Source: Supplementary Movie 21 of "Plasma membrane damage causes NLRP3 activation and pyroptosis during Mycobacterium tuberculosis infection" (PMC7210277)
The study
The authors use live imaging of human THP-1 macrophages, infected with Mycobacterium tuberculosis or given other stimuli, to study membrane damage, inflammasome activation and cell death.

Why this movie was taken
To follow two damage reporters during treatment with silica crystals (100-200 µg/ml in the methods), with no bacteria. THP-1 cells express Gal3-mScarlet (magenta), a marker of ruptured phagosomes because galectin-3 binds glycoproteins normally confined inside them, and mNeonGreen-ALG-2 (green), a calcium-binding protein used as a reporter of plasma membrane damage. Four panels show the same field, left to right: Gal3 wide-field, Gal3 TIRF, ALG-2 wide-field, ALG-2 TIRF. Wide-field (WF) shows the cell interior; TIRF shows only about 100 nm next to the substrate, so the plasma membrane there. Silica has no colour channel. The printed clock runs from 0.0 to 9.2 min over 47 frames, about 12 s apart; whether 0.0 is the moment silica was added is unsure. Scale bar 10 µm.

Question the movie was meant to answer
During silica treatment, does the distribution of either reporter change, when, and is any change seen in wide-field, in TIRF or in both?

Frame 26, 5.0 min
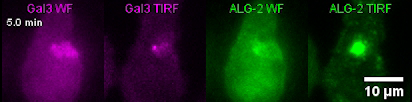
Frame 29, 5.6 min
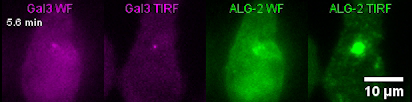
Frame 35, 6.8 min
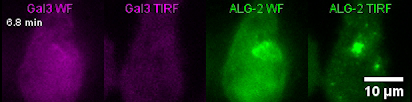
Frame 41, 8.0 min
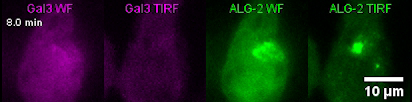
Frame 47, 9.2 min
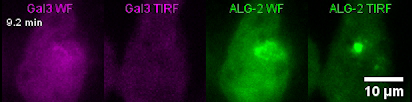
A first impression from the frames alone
ALG-2 coats the damaged compartment minutes late, building up while the basal ALG-2 response shrinks and after Gal3 has left. Seen: ALG-2 in wide-field gathers along the edges of the former Gal3 zone from about 6.2 min, plateaus near 7.4 to 7.6 min and persists to 9.2 min, while the TIRF focus contracts and the scattered puncta fade. During the main Gal3 accumulation, at 2.4 to 3.8 min, this compartment had no comparable ALG-2 coat. Established: ALG-2 binds membranes with calcium and recruits ALIX and ESCRT-III. Inference: either the surface wound supplied the calcium that the ruptured phagosome alone lacked, or the phagosome became continuous with the outside so that its membrane now behaves like wounded plasma membrane. The late build-up as bulk calcium seems to fall favours a local, lasting source.

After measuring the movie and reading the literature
Repair protein coats ruptured silica compartment minutes late
In one silica-treated macrophage, a calcium-binding repair protein gathers over an already ruptured internal compartment only after the cell surface below is hit, in two steps, while the rupture marker disappears; why it is late was not tested.

Silica crystals can tear the phagosome that holds them and the plasma membrane too. Here the rupture marker Gal3 fills a compartment of about 9 by 6 µm from 2 min and ALG-2 jumps at the imaged surface at 4.2 min. The first reader noted that ALG-2 later gathers over the compartment. In this one cell that is real. Away from the surface focus, wide-field ALG-2 stays near 0.8 of cytosol until 6.1 min, then reaches 1.02 by 7.7 and 1.11 by 9.1 min, while zone-to-surround contrast goes from 1.12 to 1.50 and texture elsewhere is flat. A second mask agrees and rules out bleed-through.

Two corrections: the pattern starts at 4.8-5.0 min, as Gal3 falls, with a larger step at 6.4-7.4 min; and diffuse basal ALG-2 hardly shrinks.

ALG-2 after Gal3 on one compartment is common: 4 of 5 other movies. What this means is less clear, and checks made after my first version weakened it. In Movie 16, the other film where both planes can be timed, ALG-2 reached the compartment about 2.5 min before the basal surface focus. In the lysosome-damage control, which I had called negative, 1 of 9 Gal3 patches gained ALG-2 clearly without a surface focus, although ASC also rose there. So surface-first order holds in 1 of 2 movies, and the control is not clean. Near-complete Gal3 loss did not repeat in any living cell (0 of 5), with partial loss in Movie 16.

I still slightly favour calcium entering through the surface wound (45%), because this compartment was strongly Gal3-positive for 2 min with no ALG-2 and because the paper saw calcium at ALG-2 but not Gal3 events in infection. Further leakage from the phagosome itself (25%) is the main rival; calcium leakage at silica phagosomes is published. Opening to the outside (15%) and plasma membrane folds (9%) are not excluded. No calcium or membrane marker was imaged, so cause is untested.

The paper prints this cell only to +5 min and assigns ALG-2 to the plasma membrane; Fig. 8b pictures ALG-2 on a Gal3-positive silica site, and Supplementary Fig. 7 does not show the coat. Parts of the chemistry are known. What is left as new is the two-step sequence in one cell. Deciding test: calcium, an impermeant dye and a lysosomal membrane marker together, removing extracellular calcium before the surface event, in many cells.

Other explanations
1. Worsening or repeated damage of the phagosome itself (its own calcium leak), with the surface event parallel or secondary (about 25%). For: interior-first order in Movie 16; one Movie 25 patch; stepwise rise here and in Movie 22. Against: strong Gal3 without ALG-2 for 2 min here; no new Gal3 burst at 6.4 min. 
2. Compartment opens to the outside and acts as wounded plasma membrane (about 15%). For: Gal3 collapse within about a minute; lasting signal; focus touches the zone. Against: cytosolic Gal3 rose (76 to 90) as the zone emptied, as release into the cell would give, though cytosolic ALG-2 rose in parallel (124 to 143), so thickness or focus may explain both. No dye test. 
3. Deeper plasma membrane folds or an upper-surface wound around the crystals, seen only in wide-field (about 9%). The paper's own PM reading; footprint match argues against but depth is unresolved. 
4. ER exit sites or Golgi beside the compartment (about 4%). No marker; footprint match argues against. 
5. Glare from the TIRF focus, thickness, focus or display (about 2%). Against: focus dims while zone brightens; far half shows it; Gal3 does not follow.

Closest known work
Nearest opened: PMC7210277 (source), same cells, Gal3 then ALG-2 on the same site; assigns it to the plasma membrane and prints this cell only to +5 min. Left as new: the 5-9 min build-up over the old Gal3 footprint in two steps while Gal3 leaves, in one cell. PMC6282207 (opened): ESCRT-III CHMP4A on silica particles at 15 min, fixed cells, no wound timing; no ALG-2 in the passages returned. PMC13144738 (opened): calcium leaks around silica phagosomes in THP-1, CHMP2A on crystals, ALG-2 knock-out; this shows silica phagosomes can leak calcium themselves, which supports rival 1; no live ALG-2 or surface-wound order in the passages read. PMC8755444 (opened): calcium influx, ALG-2/ALIX/ESCRT-III at Candida invasion pockets; plasma membrane, epithelium. PMC9436306, PMC10907313 (abstracts only): calcium-dependent ALG-2 membrane binding in both kinds of repair. PMC11145288 not available.

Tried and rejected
Rejected artefacts: glare from the TIRF focus (far-zone pixels only), whole-cell brightness, focus, thickness (ring, texture, Gal3), Gal3 bleed-through, repeated frames, saturation (small, late). Weak: late ALG-2 fine pattern against remaining Gal3, r 0.10.
Withdrawn from my first report: (a) 'absent in Movie 25'. The first measure used a mask including edges and had no positive control; redone on Gal3-gaining pixels, pooled ALG-2 contrast rises 0.9 to 14 as Gal3 rises 0.9 to 27, mostly from 1 of 9 patches; the other 8 end at 3.8-11.9. Basal TIRF texture also rises there, 4.65 to 7.96. (b) 'Gal3 stays in Movie 16'. In a fixed mask it drops from 2.43 to 1.7 as ALG-2 arrives, part of which may be bacterial movement. (c) Surface-first order as general.

